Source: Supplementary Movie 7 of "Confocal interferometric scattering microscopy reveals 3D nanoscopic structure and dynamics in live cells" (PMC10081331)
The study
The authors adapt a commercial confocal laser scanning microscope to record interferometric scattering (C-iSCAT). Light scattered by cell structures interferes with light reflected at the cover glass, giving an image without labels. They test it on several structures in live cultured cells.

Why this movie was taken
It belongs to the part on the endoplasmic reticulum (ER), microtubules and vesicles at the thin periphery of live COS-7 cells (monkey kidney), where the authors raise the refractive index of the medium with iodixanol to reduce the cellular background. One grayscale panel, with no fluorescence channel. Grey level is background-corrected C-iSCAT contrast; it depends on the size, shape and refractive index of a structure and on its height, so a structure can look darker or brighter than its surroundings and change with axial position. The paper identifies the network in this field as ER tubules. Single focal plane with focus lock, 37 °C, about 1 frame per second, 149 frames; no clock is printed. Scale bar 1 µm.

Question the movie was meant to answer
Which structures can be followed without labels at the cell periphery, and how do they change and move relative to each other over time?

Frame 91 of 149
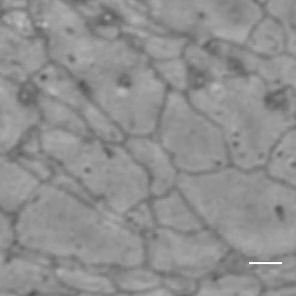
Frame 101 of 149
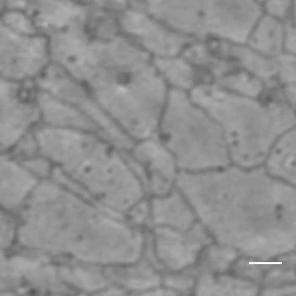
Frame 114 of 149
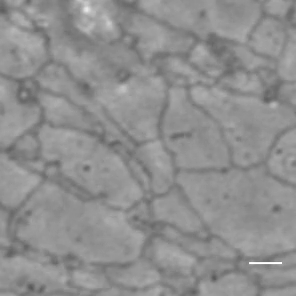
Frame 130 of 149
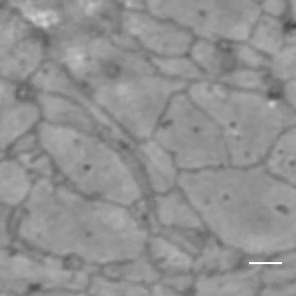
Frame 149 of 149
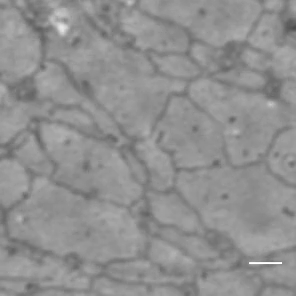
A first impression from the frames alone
A dense organelle leaves the ER wall, becomes a free rod and loses an end piece, probably by dividing. Seen: the body parked on the wall becomes elongated, then a free straight rod by about 112. Its end separates at 115-117 and the shortened rod later turns along the wall. Known: contact with ER often marks endosome fission sites. Inference: here the separation seems to occur after the rod has left the visible tubule, so it may not need that ER contact, unless ER lies above or below the focal plane. Parting of two attached vesicles fits too.

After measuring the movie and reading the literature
Jointed rod in ER mesh separates in two
In one event, a dark body that had been resting on the ER network unfolds into a rod and parts into a short rod and a dot about 0.8 µm from the nearest obvious ER strand; it already looked two-part in some earlier frames, so it may be attached vesicles coming apart rather than an organelle dividing.

What cannot be tested comes first: this movie has no membrane, lumen or ER label and one focal plane, so neither division nor independence from ER contact can be established. What follows is one event in one cell.

In the thin edge of a live COS-7 cell, a dark body appears on the left wall of an ER polygon at frame 98, comes away during 101-109, opens from an L shape at 110 into a rod about 0.58 µm long at 112, and from 117 is a short rod and a separate dot. The rod later lies along the wall. Movie 6 shows the same event but is the wider view of the same recording, so independent repeats are 0 of 3 movies opened, two of them only glanced at.

Two details of the first account change. The end piece is distinguishable before frame 115 in 3 of 6 frames: a rod plus a dot fits best at 110, 111 and 113, and at 113 the waist is almost as deep as at the final gap (13.2 against 14.5 grey levels). Against this, frames 112, 114 and 115 look continuous, a bent rod fits 114-115 as well, and the isolated rod itself looks split by eye at 137, a frame that I did not measure. Second, the rod is not shortened: where the fit is usable, its arm is 11.5-14.7 px before and after. Total darkness is unchanged within about 15-20%, which both division and detachment predict.

The same recording gives two examples of several bodies making rod-like images: a dot and a short rod that meet at 88-89 and later look like one arched rod, and a row of dots that regroups. They may have fused, so they show visual joining only. I put detachment of linked bodies at 0.5 and true fission at 0.4: close to undecided.

The separation is about 0.8 µm from the visible left wall, but a faint unidentified spot sits 0.25-0.3 µm away, out-of-plane ER would be missed, and the body had been on the wall seconds before.

The paper uses these movies for ER sliding and does not mention this event (supplements by keyword, 23, 24). The nearest paper opened finds ER-linked actin at 96-100% of 70 labelled fission events; a review says that ER sets site and timing. What is new here is only a label-free view of one parting. It is real and clear, but ordinary. A continuity label with 3D ER at several frames per second would decide it.

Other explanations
1. True fission of one tubule or beaded organelle, constricted several seconds earlier: about 0.4. For: continuous-looking body at 112, 114, 115; conserved darkness; parts move together. A waist that comes and goes would also fit. Against: the rod-like joining of separate bodies elsewhere in the cell. Darkness cannot discriminate, since attached vesicles conserve signal too.
2. Chance overlap of an independent vesicle: about 0.07. Against: the dot moves with the rod through 110-126, and the static spot is a different object, detected alongside them at 115-118 and 122.
3. Height or interference artefact, or raster-scan shear: about 0.03 for the whole event. Against: both pieces hold separate positions for over 30 frames. It could explain the one-frame gap at 113.
4. ER contact not needed: untested. ER is unlabelled, one plane, contrast depends on height, a faint unidentified spot lies 0.25-0.3 µm away, and the body was on the wall seconds before.

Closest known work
Nearest opened: PMC11245118 (preprint): an ER-anchored actin probe is enriched at 96-100% of 70 endosome, lysosome and mitochondrial fission events. Same: small organelles parting near ER. Differs: identity and ER are labelled there, not here. Left as new: only a label-free view of one such parting, with no test of ER contact.
PMC9481738 (opened): review, ER defines position and timing of endosome fission.
PMC8975811 (opened, keyword passages): fast label-free ROCS imaging of vesicles; no such separation in the passages read.
PMC4634643 Rowland 2014: tried, not in the open collection.
Abstract only: PMC9274145, actin at the bud neck and ER recruitment; PMC7112762, mobile ER-derived vesicles.

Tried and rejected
Single-rod, bent-rod, rod-plus-dot and three-dot fits: rod-plus-dot and three-dot are about equal in many frames, so substructure of the rod is unresolved. A first fit and a slow tracker returned no output and were rerun. An automatic search in Movie 6 for rods losing a piece flagged 6 sites and recovered this event; 5 were inspected: this event, 1 regrouping of dots, 3 false hits (beside a bright particle, ER junctions, vesicles on a tubule). The sixth, near (932,432), was not inspected. The reverse search did not flag the doublet that joins at 88-89, so it misses real cases; no event rate is claimed. That the released dot was the pre-existing faint spot: rejected, the spot persists separately.

